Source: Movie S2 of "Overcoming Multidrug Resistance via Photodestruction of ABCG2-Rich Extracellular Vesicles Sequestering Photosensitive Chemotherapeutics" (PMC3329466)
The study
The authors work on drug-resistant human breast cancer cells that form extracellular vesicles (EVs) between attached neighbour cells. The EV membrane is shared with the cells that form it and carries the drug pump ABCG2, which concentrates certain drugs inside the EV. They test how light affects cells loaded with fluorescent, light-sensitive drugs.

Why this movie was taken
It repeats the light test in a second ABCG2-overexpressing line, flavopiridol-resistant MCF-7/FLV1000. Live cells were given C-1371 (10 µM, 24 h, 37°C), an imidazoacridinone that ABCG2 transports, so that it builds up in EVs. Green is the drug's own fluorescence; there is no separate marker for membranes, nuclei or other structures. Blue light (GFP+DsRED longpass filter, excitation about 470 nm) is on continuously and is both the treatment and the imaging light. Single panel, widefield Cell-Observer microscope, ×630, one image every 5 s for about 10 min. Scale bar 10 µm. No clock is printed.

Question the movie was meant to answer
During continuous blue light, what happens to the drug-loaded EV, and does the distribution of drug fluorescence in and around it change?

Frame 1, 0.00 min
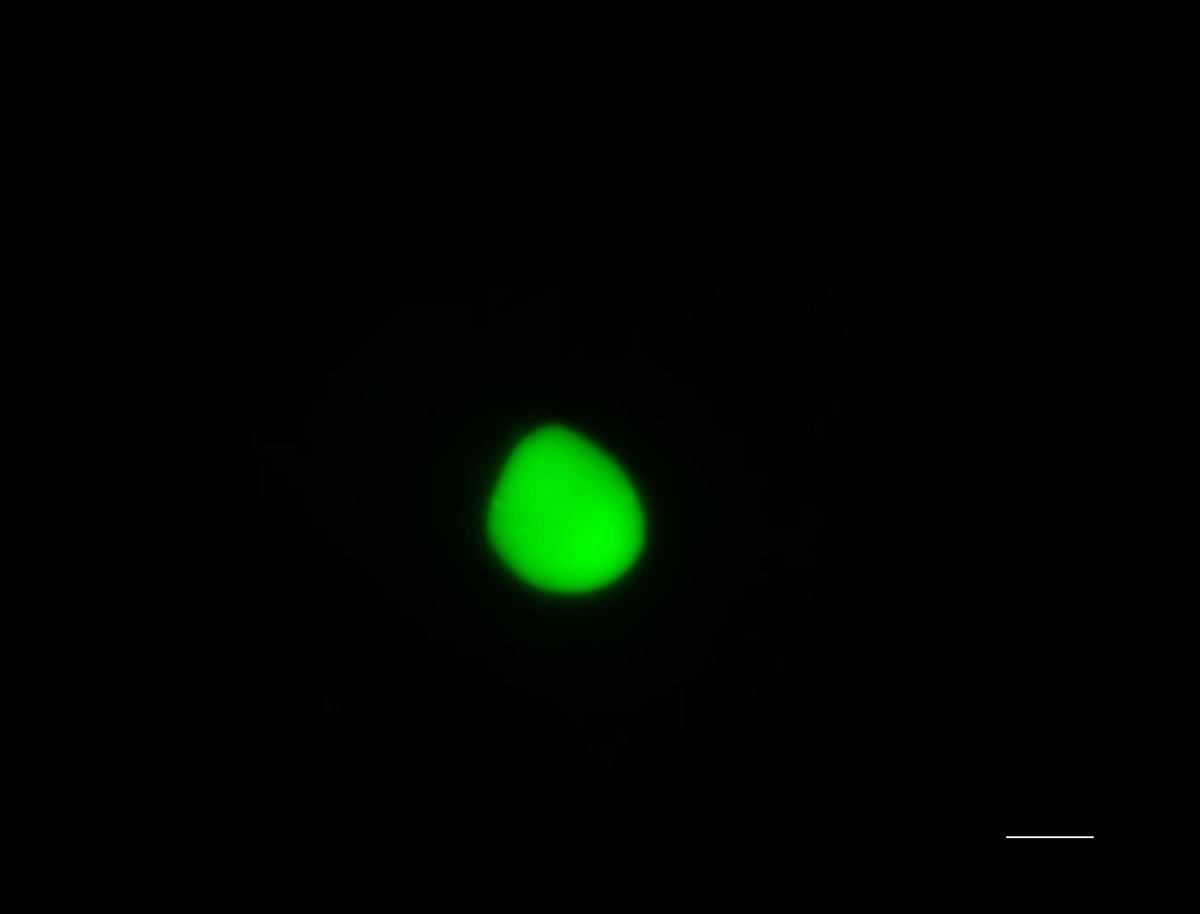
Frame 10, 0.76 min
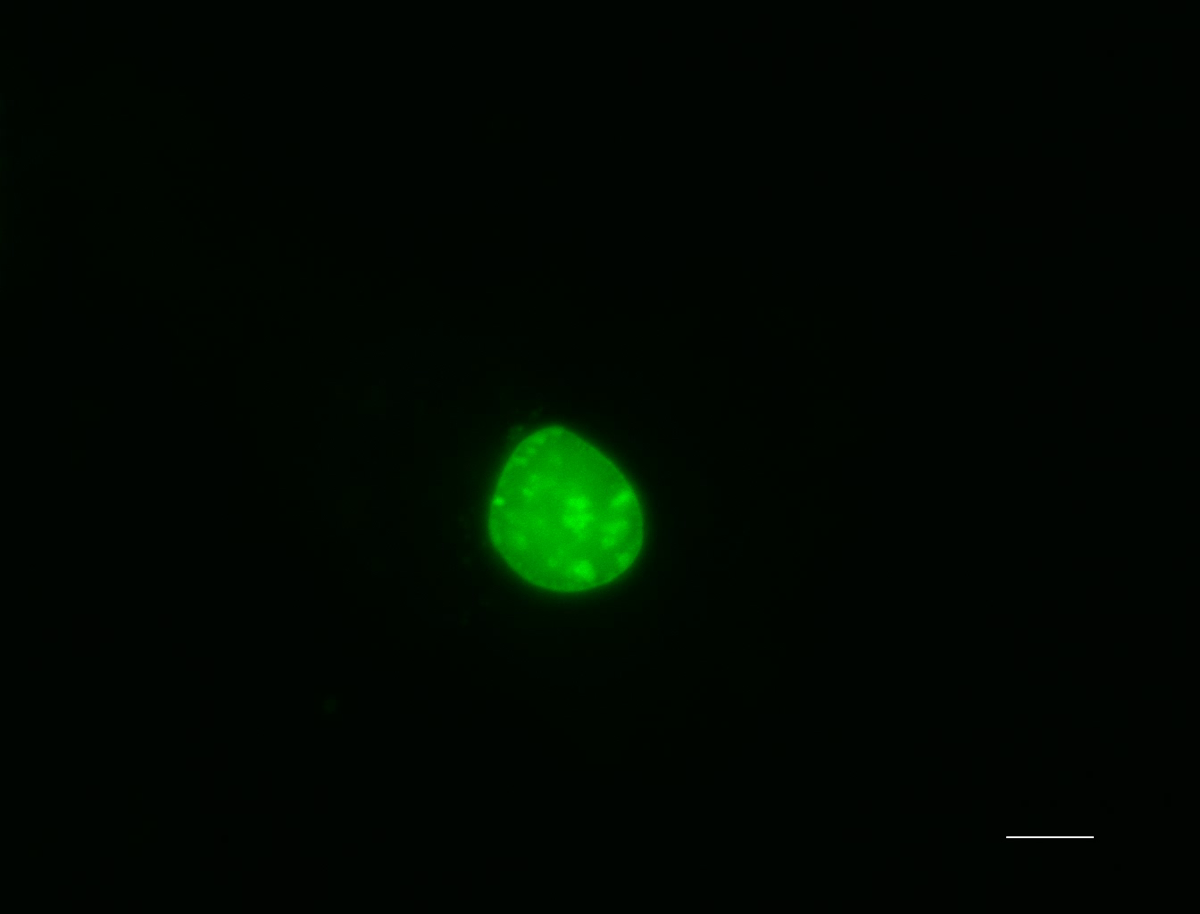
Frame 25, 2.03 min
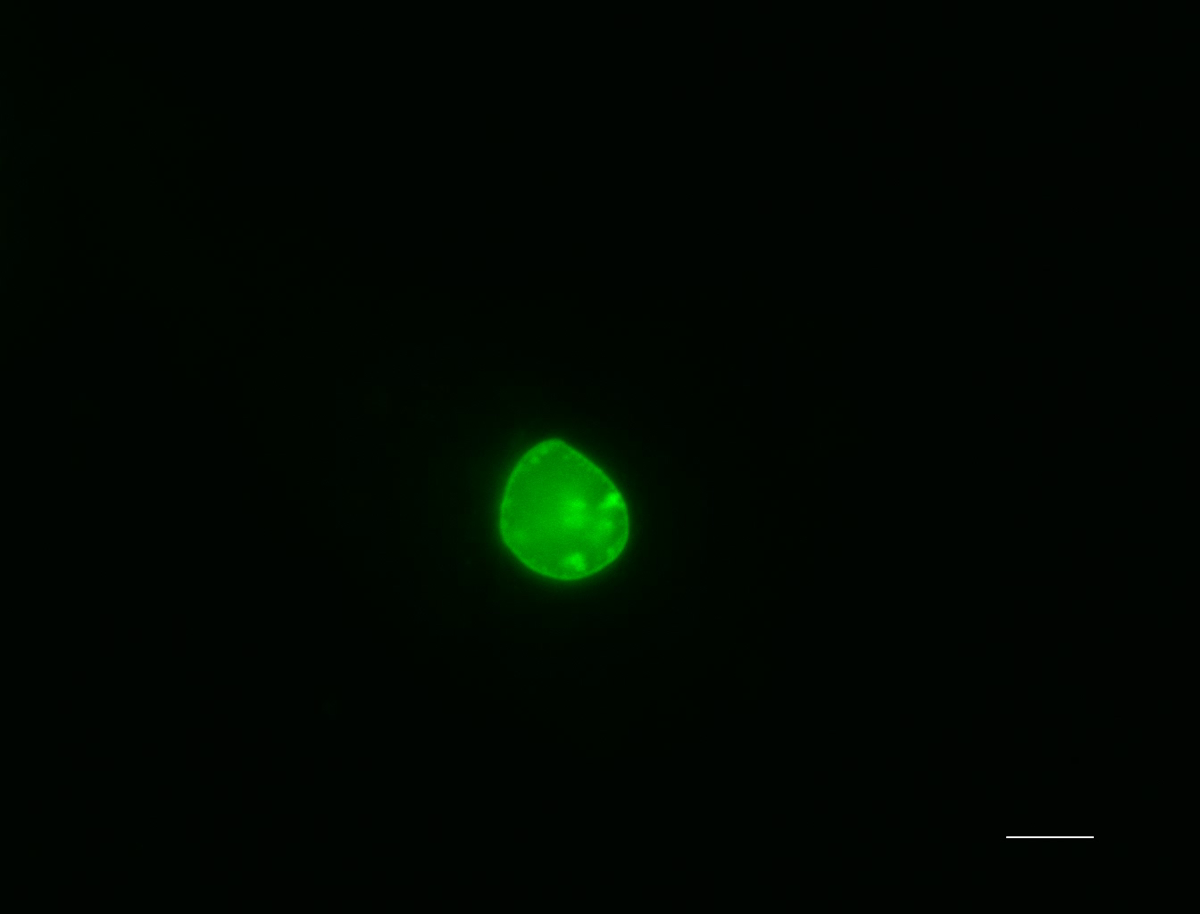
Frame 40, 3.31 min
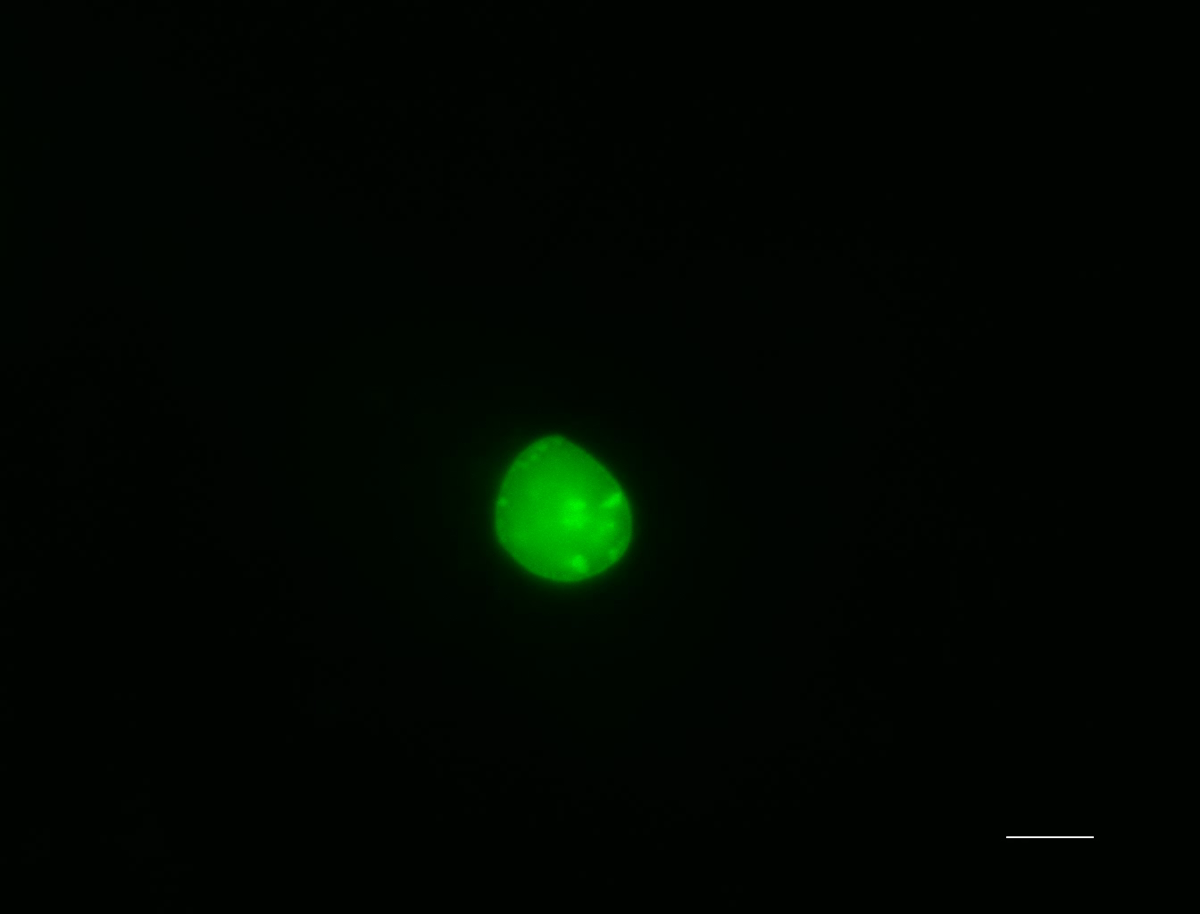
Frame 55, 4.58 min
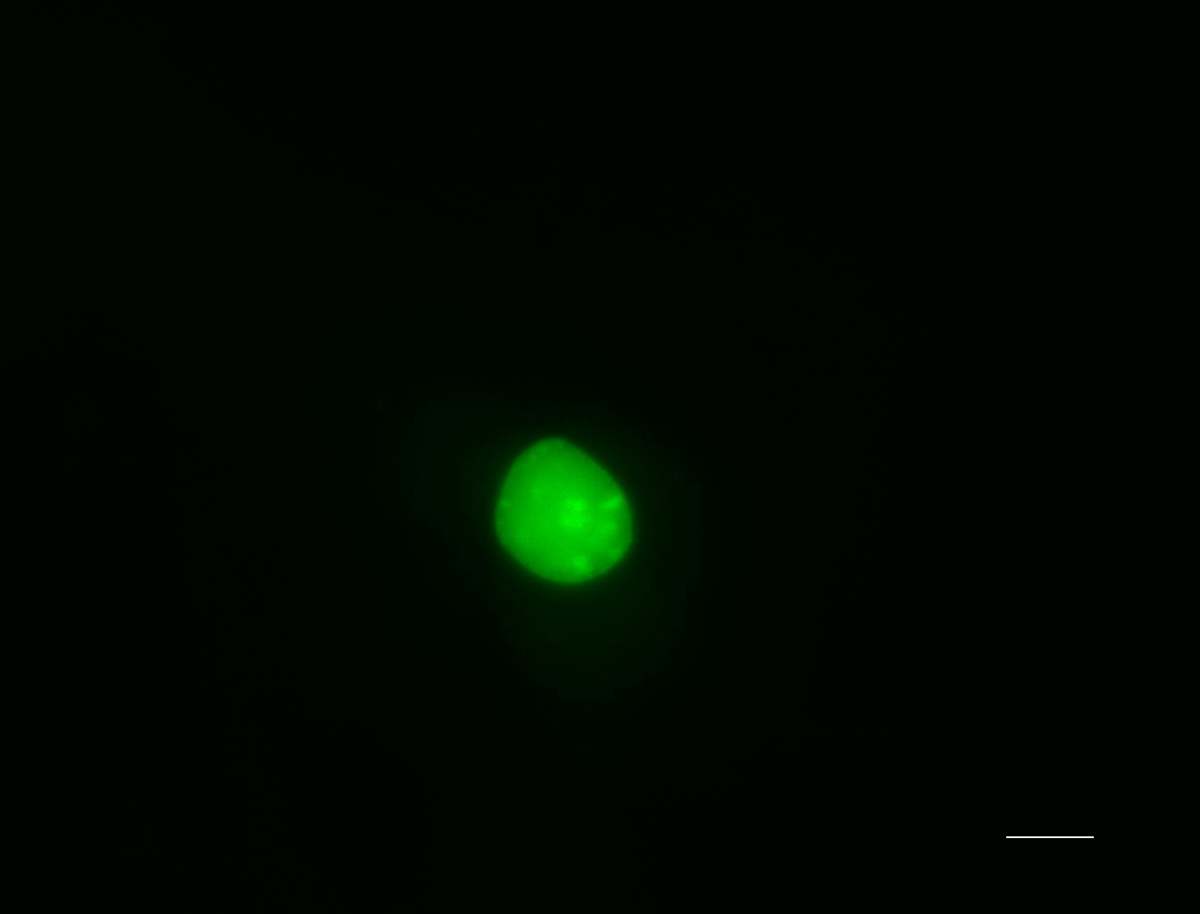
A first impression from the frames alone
EV deflates and dims, then partly refills and brightens under unbroken illumination. Seen: the EV shrinks to a minimum near frames 17-21 and then regains some size. Its lumen recovers brightness (about 2.5-fold by the notes' background-corrected estimate) before the cells clearly stain. Established: simple bleaching or one-way leakage only lowers signal, so neither explains a rise under the same light. Inference: the wall may pass small solutes but hold macromolecules and swell osmotically, while drug leaves quenched or bound states, meets a new luminal pH, or turns into a brighter photoproduct. A photoproduct made everywhere could also explain the later brightening of the cells without any transfer, so this matters for the main conclusion.

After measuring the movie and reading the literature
Lit drug vesicles dim, then brighten before emptying
In three of four drug-filled vesicles measured under steady blue light, the wall first outshone the interior and then the interior outshone the wall again before drug flooded the cells; how much the glow really recovered, and why, cannot be told because every frame was rescaled to its own brightest pixel.

A drug-filled vesicle (EV) held between resistant breast cancer cells is lit continuously with blue light. The first reader saw it deflate and dim, then partly refill and brighten. Raw intensities, a z-stack and drug solutions under the same light would decide the matter; none is available, so the cause stays untested.

Deflation is large: the outline loses about a third of its area by frames 20-23. Refilling is small: granules and wall spread by 10% in area by frame 45, then partly fall back. It occurs in 1 of 4 EVs given this drug. The three EVs in Movie S1 keep shrinking at this stage, with only slight late enlargement in two. Osmotic refilling is therefore a weak general idea.

Brightness is harder. The brightest EV pixel is pinned near the top of the display range throughout, and nearly so in S1 and S4, as autoscaling would do. The lumen's displayed rise is 1.25-fold. The reader's 2.5-fold needs a constant background and no clipped offset; reasonable offsets give 1.45 to 2.3.

One result survives scaling. At the minimum the wall is brighter than the lumen; later the lumen is brighter. This order reverses in 3 of 4 EVs; in the fourth it barely changes. Relative to one bystander object, all three S1 lumens rise 1.5- to 1.9-fold at different times, and whole-EV signal rises too. But two of those three hardly dip below their first frame by this measure, and the bystander itself changes shape. Edges and granules also lose contrast as the rim fades, so focus drift contributes and might explain more. I give a true lumen recovery about 60%. Topotecan EVs in S4 show no such stage, although autoscaling hides any shared dip.

The suggested threat to the paper, a photoproduct brightening cells without transfer, is disfavoured but not excluded. In S1 the cells brighten late as the left EV empties, and in S4 one measured EV dims as its cell lights up. In S2 itself the EV stays bright, so S2 cannot decide. Two S1 cell regions also brighten early and fade while EVs recover, hinting at drug re-uptake; S2 does not show this, and bleaching would fit.

The paper reports shrinkage, rupture, leakage and a 'gradual decrease' of EV fluorescence; the two figures opened show endpoints. Rising green emission from a crowded dye under light is known for acridine orange in lysosomes, and light-driven shrinkage for synthetic vesicles. What remains new is the wall-then-lumen order in these EVs.

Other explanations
1. Focus drift as main cause (about 20%; likely contributor). For: edge sharpness falls with rim loss (S2 0.069 to 0.050; S1 left 0.076 to 0.042), granule contrast falls (80 to 42), S2 rim returns late. Against: granules move apart coherently; whole-EV/bystander signal rises; the bystander does not blur (0.044 to 0.053), though it may lie in another plane.
2. Display autoscaling alone (about 10%). For: pinned maximum, wandering background. Against: it cannot reverse rim/lumen order, move granules, or give three EVs different timings.
3. Remaining 10%: mixtures or none of these.
Mechanisms inside a real recovery, not separable here: (a) release from wall/clumps and dequenching; (b) brighter photoproduct inside EVs; (c) luminal pH change; (d) re-uptake of early-leaked drug. For (d): two cell regions in S1 rise, fall and rise (7.8 to 1.9 to 11.7 and 0.75 to 0.17 to 1.38 against the bystander) while the left EV does the reverse. Against (d): bleaching fits the fall, EV glare contaminates these regions, and S2 shows no such cell fall during its recovery (left region about 8.7 to 8.2, lower region 1.4 to 3.9).
Photoproduct formed everywhere, without transfer: disfavoured, because in S1 late cell signal rises as the left EV falls 10.6 to 5.7, and in S4 the bottom EV dims 165 to 127 as its cell lights up (1 of 2 EVs measured). Not excluded for S2, where the EV stays bright to the end.

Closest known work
Nearest: PMC10459729 (opened, passages): acridine orange in lysosomes under blue light; membrane photo-oxidised, proton gradient lost, dye released, green emission rises. Same: light raises green signal from a concentrated dye. Differs: lysosomes, and no shrink-then-recover lumen in the passages read.
PMC3329466 (opened, source): same movies; shrinkage, rupture, leak reported; middle stage not found.
PMC8323123 (opened, passages): synthetic vesicles with chlorin e6 shrink to about a quarter of volume under light, with transient pores; no rebound in the passages read.
PMC3025911 (opened, passages): structure of these EVs and drug uptake; no light test in the passages read.
PMC4685267 (opened, passages): endosomal pH rises before photo-induced escape.
PMC7895399 (search abstract only): self-quenching at high concentration.
Left as new: only the wall-then-lumen order within these EVs, in 3 of 4.

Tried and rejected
First segmentation failed because its threshold was taken outside the EV; discarded. Far background and the bystander were tried as gain references; they agree only roughly, so no fold change is accepted as exact. The S2 debris spot fades 7.9 to about 1 and cannot separate bleaching from gain. Single-spot tracking jumped between granules; whole-pattern scaling replaced it. S1 scaling fits after about f50 have corr about 0.6 and the right EV at f71 (0.15) is unusable. Small late enlargements in S1 (left outline 39,563 to 42,793 px, f57-73; left scaling 0.94 to 0.97 and bottom 0.95 to 1.00) come after the lumen recovery and were not counted as repeats. Nine literature searches.

